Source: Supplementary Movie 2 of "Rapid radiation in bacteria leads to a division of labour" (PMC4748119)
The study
The authors grow colonies of Pseudomonas fluorescens Pf0-1 on agar. They study two strains, a mucoid one (M, rsmE mutant, makes a glucose-based polymer) and a dry, wrinkly variant (D, wspC mutation), and ask how mixed colonies spread outwards.

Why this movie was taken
To follow cells in the area behind the spreading edge of a colony started from a 1:1 mix, on day 4. M is labelled green and D red (GFP and DsRedExpress). Live confocal imaging directly on the agar plate without a coverslip, shown as one tilted 3D rendering. Images every 20 min. To limit photobleaching, only green was recorded until the last frame, which has both channels; so D cells are not shown before then, and dark areas need not be empty. Printed axes are in µm: X and Y run to about 250, Z to about 30-40. No clock is printed and no label marks the colony edge. The file has about 6 distinct images, many repeated.

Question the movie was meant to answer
How do M cells behind the spreading edge behave over time, and where are they relative to D cells?

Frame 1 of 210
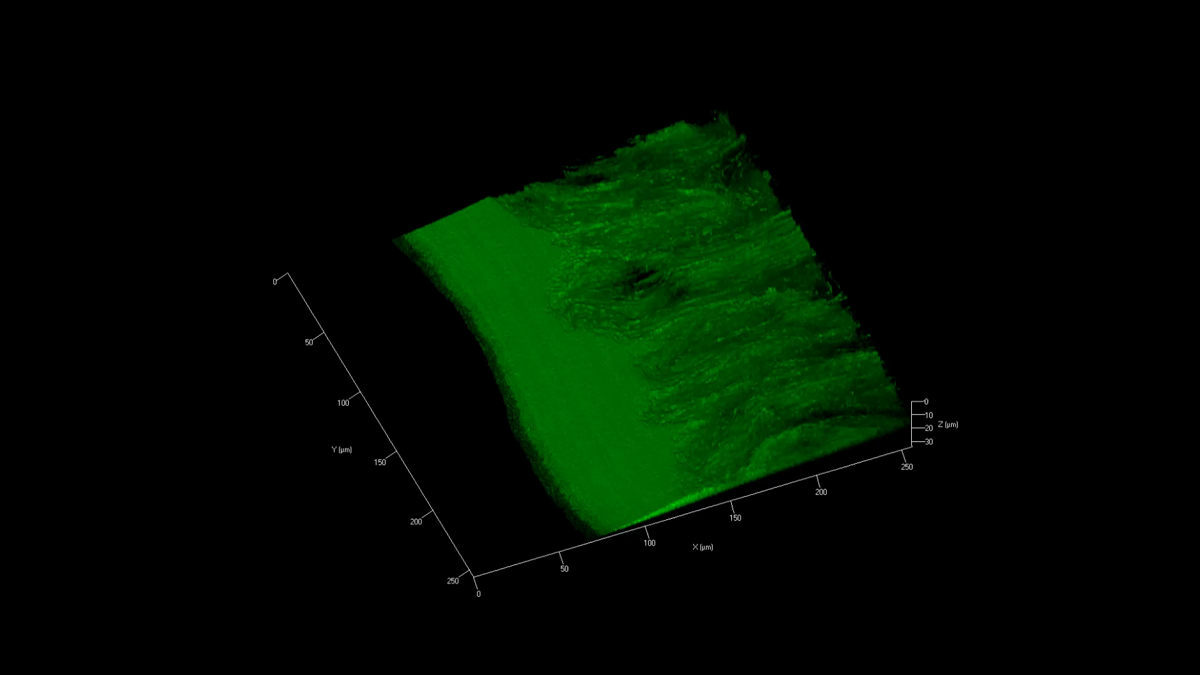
The system is a growing bacterial community on agar in which two close relatives of *Pseudomonas fluorescens* share space. M cells have lost RsmE, one of a family of RNA-binding repressors, and so secrete a glucose-based polymer and, in related work, a biosurfactant that promotes spreading (PMC9578434). D cells carry a mutation in the Wsp system; in this species dry variants have raised cyclic-di-GMP (PMC9600634). Neither type spreads well alone, but mixtures do (PMC9600634). Colonies normally expand as dividing cells push on neighbours, and secreted polymer can add swelling (shown in *Vibrio cholerae*, PMC5569112). The movie asks how M behaves behind the spreading edge and where it sits relative to D.

By day 4, M cells have organised themselves unevenly. They fill a nearly continuous band, roughly 70 µm wide, with a smooth, curved border; where the volume is cut, the band is a wedge, thin at the border and thicker behind it. The band's back margin is lobed, and beyond it M breaks into streaks and curved files, many running towards the band, with a few darker gaps. Such alignment suggests rods ordered by growth pressure, shear or flow, but one time point cannot show movement.

Only GFP is recorded here. In the companion movie of the same mix, the final two-channel image shows M alone forming such a rim, with no D beyond it, and D overlying M from a similar lobed margin backwards. So this smooth border is probably the colony edge, and D probably already covers the streaks.

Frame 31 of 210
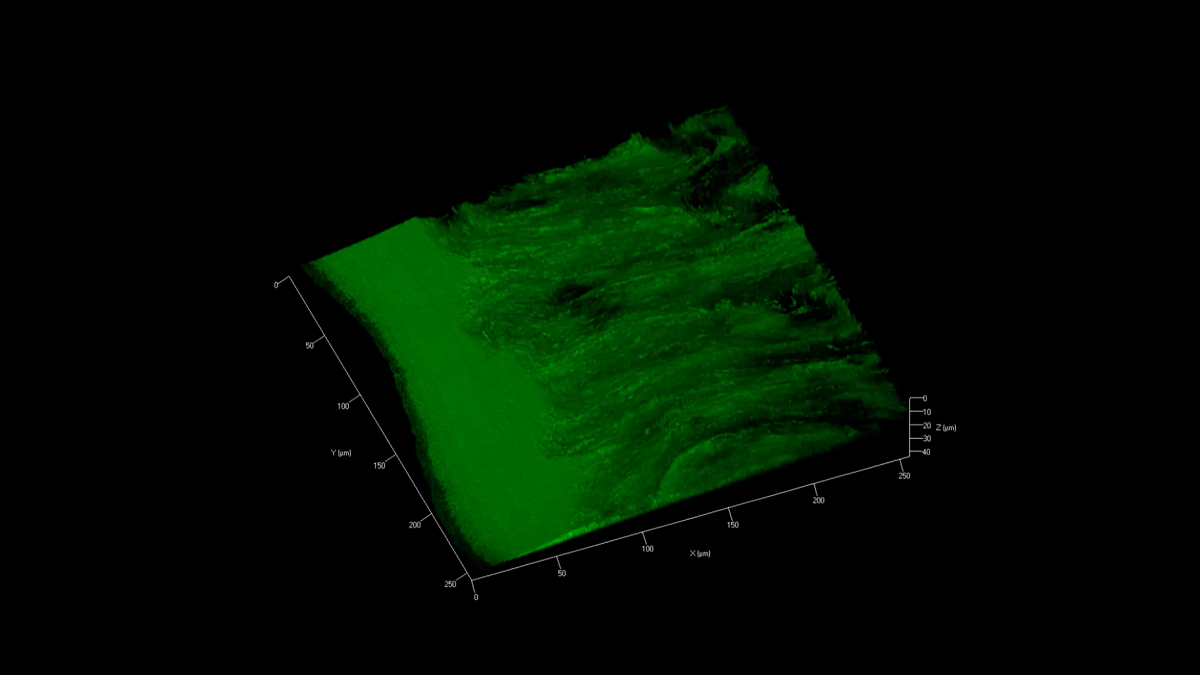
The M population is flowing towards the side of its smooth border, and it stretches as it goes. The border and the dense band's back margin have both advanced by roughly 50 µm, so the band has kept its width. The streaked cells follow more slowly: the dark gap among them has moved about 37 µm and cells near the far rear about 30 µm. So much of the trailing population travels too, which is more than new growth added at the rim. Dark spaces widen towards the rear, as expected if the trailing material is being drawn out. Stage drift could add to a common shift but would not explain a speed that rises steadily towards the edge.

If this is one 20-min step, the edge moves at about 2.5 µm per minute, close to the 1.9 µm per minute or so in the companion movie of another mixed colony. Probably division across a wide zone, plus swelling of secreted polymer, drives the flow, which would align the files. This supports the flow explanation of the streaks. D is unlikely to be pushed ahead of M, since in the companion movie M alone meets the bare agar; whether D presses from above or behind remains open.

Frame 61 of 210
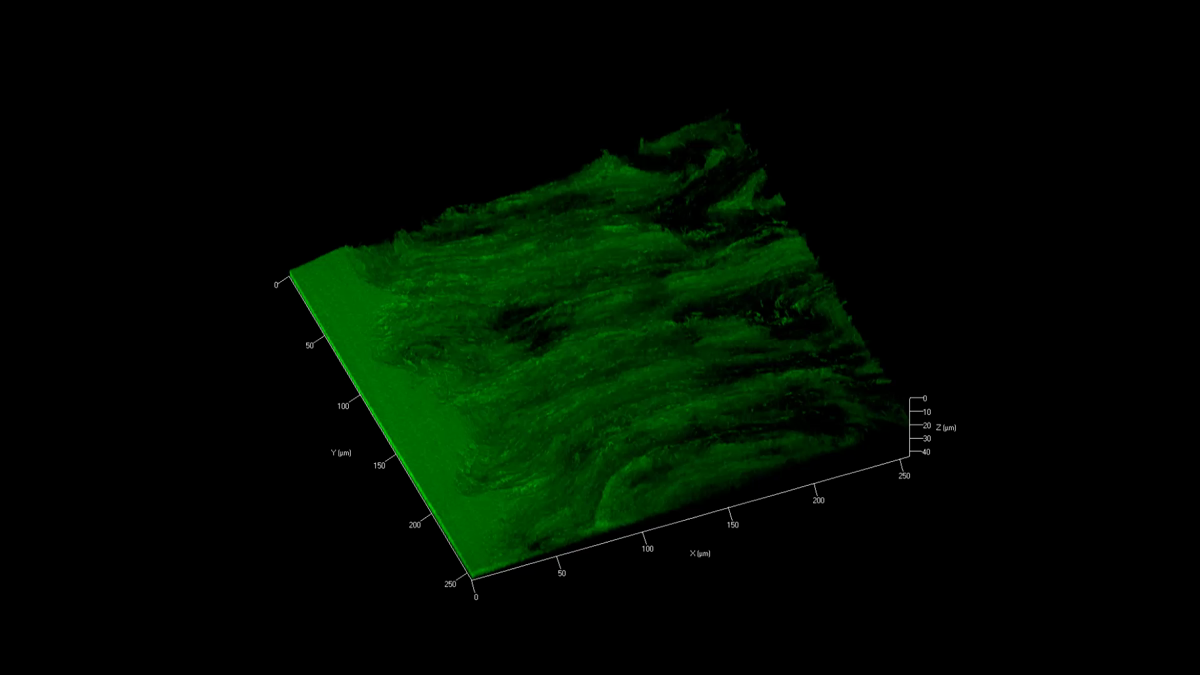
The M population keeps flowing outwards, and it stretches as it goes because its front moves faster than its rear. The smooth border has now left the imaged volume, so the straight edge is only the limit of imaging. The back margin of the dense band has advanced by nearly 50 µm and the arched fold by roughly 40 µm. The dark gap has moved about 35 µm, while cells at the far rear have moved only 15-20 µm, clearly less than cells in the same place one step earlier. This gradient strengthens the stretching idea and argues against stage drift.

M is therefore slowing wherever the edge has moved on. Measured back from the edge, speeds look much the same as before, so the flow seems to be a zone that travels with the rim rather than a drive that is fading everywhere.

As M extends, gaps in the trailing material widen, probably because M thins there or D takes its place. Just behind the band, curved files have tightened into a small loop while being carried forward. The band ahead moves faster than these files, so they are not visibly piling into it; the loop more likely reflects local rotation at the lobed margin, where, judging by the companion movie, D probably begins to ride over M. Probably growth and polymer swelling across a broad zone add up towards the front, though pressure from D is also possible.

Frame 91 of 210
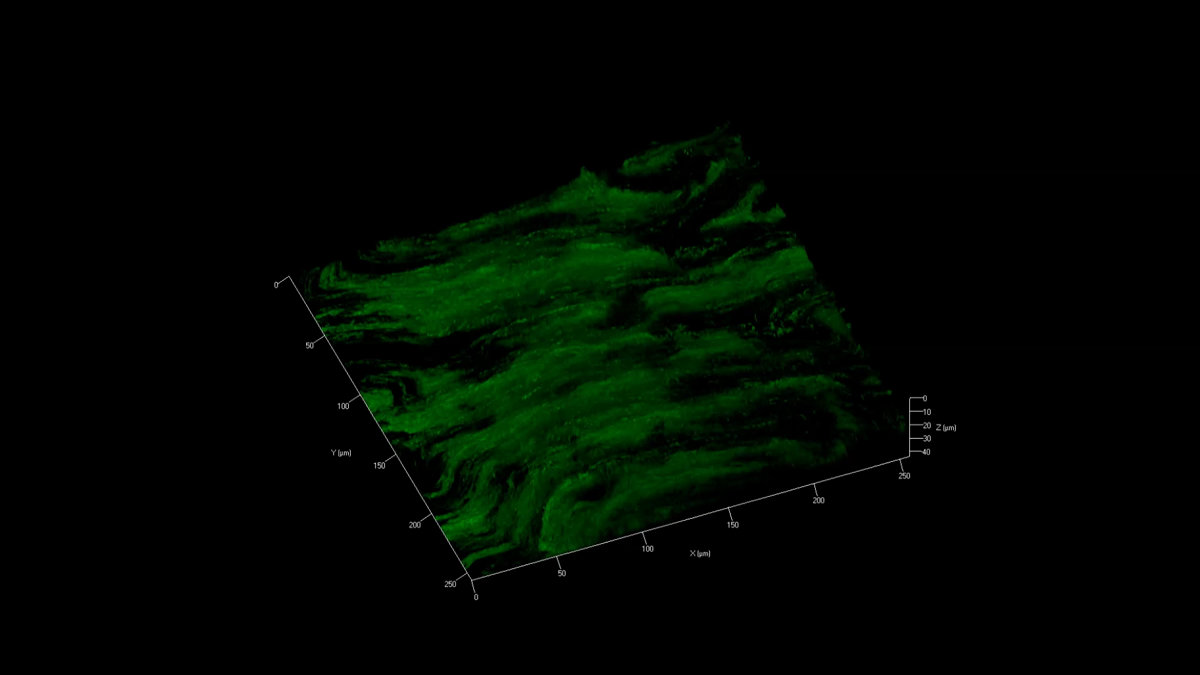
The M population is still streaming outwards, and it now breaks into separate streams as it stretches. The arched fold and the old dark gap have advanced by roughly 35 µm, the middle of the field by 15-30 µm and M patches at the far rear by only about 10 µm, so the speed gradient persists and the rear has slowed again. The dense band is gone from view, as expected: its back margin lay about 40 µm inside the volume and the cells there were moving about that far per step.

Behind it, the files are no longer simply straight. Near the leading side several turn sharply across the flow, forming hairpins and zigzags. Along the flow M is being stretched, not compressed, wherever its motion can be followed, so simple buckling against a slower mass is not supported. The folds more probably come from uneven sideways flow or rotation where M passed around lobes of D; in the companion movie M files curl beneath such lobes. I cannot trace the earlier loop reliably into one of these folds.

A dark lane between streams now reaches the leading side. Its rear part is the earlier gap carried forward, but its leading part lies in material that was full of M one step before. Stretching alone may not account for so fast a loss. M could have parted or drained there, or D could have pressed down into the space.

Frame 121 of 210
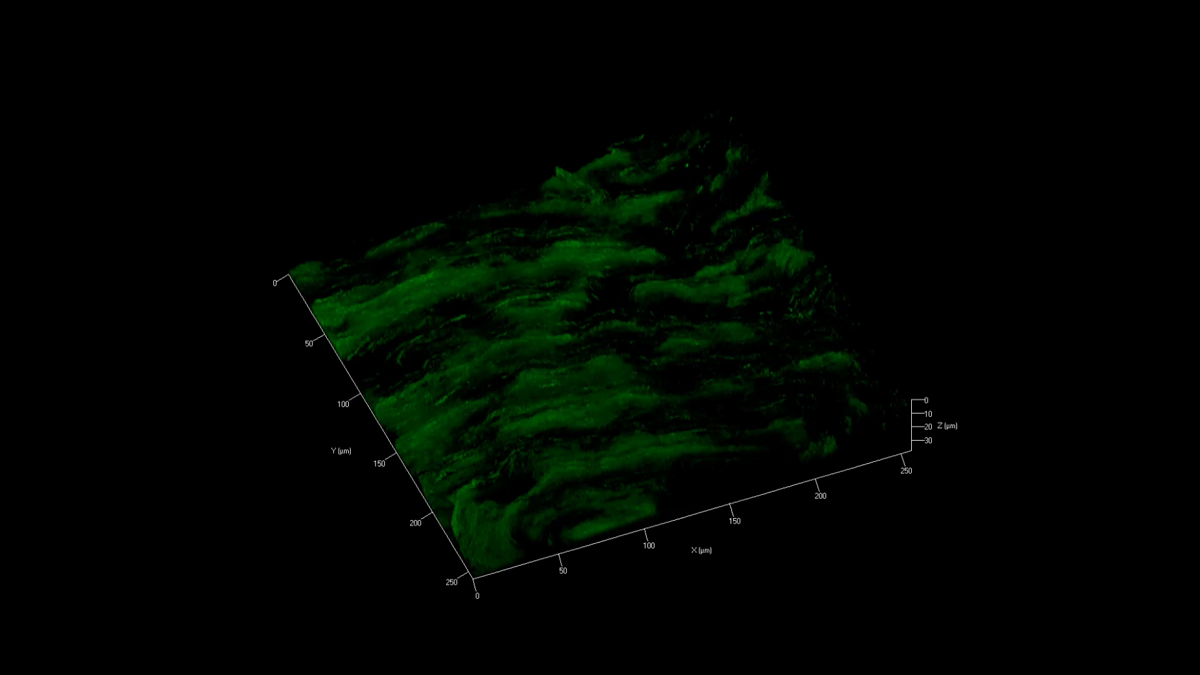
The M population keeps streaming outwards and is now coming apart lengthwise and sideways, turning from a streaked sheet into separate tongues and islands. The arched fold has advanced roughly 50 µm, while the dark gap in the middle has moved nearer 10 µm and patches at the far rear have barely shifted. That is the steepest speed difference so far if the interval is again 20 min. The hairpins near the leading side are no longer visible, probably carried out of the imaged volume.

Dark spaces have opened between the tongues, and the hollow behind the arched fold has enlarged. Many surviving patches remain nearly as bright as before, so uniform bleaching alone is unlikely, although a shallower rendered stack could hide some M cells. Probably M is draining forward faster than division refills this zone, its polymer letting packets slide past one another. Unseen D cells may be filling the gaps or squeezing M out; GFP alone cannot tell.

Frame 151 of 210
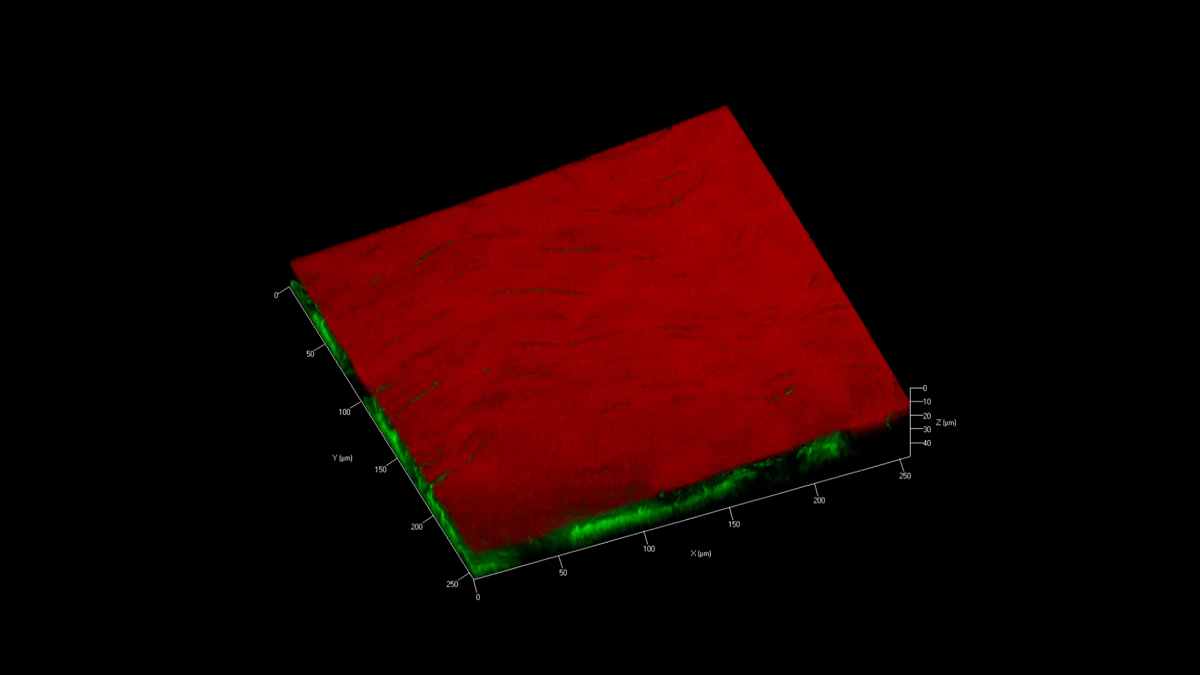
M cells lie beneath D. With DsRedExpress now recorded, D forms a nearly continuous sheet over the whole upper surface, while M lies below it on the cut sides, roughly 10-20 µm thick. M is almost continuous along the leading side but breaks into patches towards the rear, matching the thinning seen earlier. D's sudden appearance is the added channel, so I cannot say from this movie when it covered M, or whether M moved further this interval.

The colony is wedge-shaped: along the far side its surface rises from about 20 µm at the leading side to nearly 40 µm at the rear. On the cut face, M patches also sit higher towards the rear, with dark space beneath. That space could be polymer, agar, or cells whose signal is lost with depth. Thicker D could also dim M at the rear, although it would have to do so in patches.

Fine slits in the D sheet, a few showing M, follow the curved M streaks to within about 10 degrees, so D was probably sheared or carried with the flow. In the companion movie, clefts lined with M run back between lobes of D at its front, so some slits here may be seams left where lobes closed together. D overlies M tongues and gaps alike. Probably D's growth presses the polymer-rich M layer against the agar and squeezes it outwards, with M lubricating the slide. The layering fits that but does not show force.

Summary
M cells form a polymer-rich layer that flows outwards and stretches. If each distinct image is one 20-min step, it began (0 min) as a dense rim backed by aligned files. By 20 min the rim had advanced roughly 50 µm, and by 40 min its border had left the imaged volume. The trailing cells followed more slowly, and at the far rear the advance fell from about 30 µm per step to 18, 10 and almost nothing, so a speed gradient stretched the population. By 60 min M had split into streams with transient hairpins near the leading side, and by 80 min into tongues and islands. At about 100 min, the DsRedExpress channel showed a nearly continuous D sheet overlying M, on a colony that thickens rearwards.

Probably M division and polymer swelling, confined between D and agar, drive M towards the edge, with growing D adding pressure and polymer lubricating the slide. The movie shows motion and final layering, not force. Slits in D parallel to the M streaks suggest that M and D are mechanically coupled.

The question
The movie answers this partly. It clearly shows M behind the edge moving collectively towards the leading side, fastest at the front, while thinning and separating into streams (frames 1-121). Frame 151 clearly places most M beneath a D sheet, with a little M in slits. Within this movie that location is known only at the last time point. The companion movie of the same mix (day 5) fills part of the gap: a similar rim is M alone, and D begins at its lobed back margin and overlies M behind it. The same lobed margin is present here from frame 1, so D was probably overhead throughout. Neither movie shows whether D squeezes M out, and neither contains an M-only colony. Other work from this system reports that neither type spreads alone, whereas the mix does (PMC9600634).

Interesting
1. M flow looks like a zone that travels with the edge. M moves about 50 µm per step near the rim, about 30 µm when 150-170 µm behind it, and almost stops beyond 250 µm, and this profile is similar at each step although the edge has moved on. Moderately sure: after frame 31 the edge position is extrapolated. Test by following the edge with the stage and mapping velocity against distance from it.

2. M may be exported faster than it is replaced. A fall of about 2 µm per minute across 170 µm is a stretch of roughly 0.7 per hour, matching a doubling of about an hour, probably faster than four-day-old cells divide. The dark area behind the edge grows far more than dimming of the brightest patches predicts, which supports real thinning or local displacement. Moderately sure, since it depends on the interval. Test by tracking cells, measuring division and following M thickness.

3. D carries fine slits along the M streaks, a few showing M. D may be splitting as it spreads sideways, M may be wedging upwards, or the slits may be seams between merged D lobes, like the M-lined clefts at the D front in the companion movie. The slits are clear but their cause is a guess. Test with two-colour time-lapse, and laser cuts in D to measure recoil.

4. M files fold into hairpins near the leading side (frame 91) although the flow is stretching along its length wherever it can be followed. Simple buckling against a slower band does not fit, because the band was the fastest part; rotation beneath advancing D lobes fits better. Low to moderate confidence, because the band was already out of view. Test by keeping the edge in view in both channels, and repeating with an M strain lacking polymer.

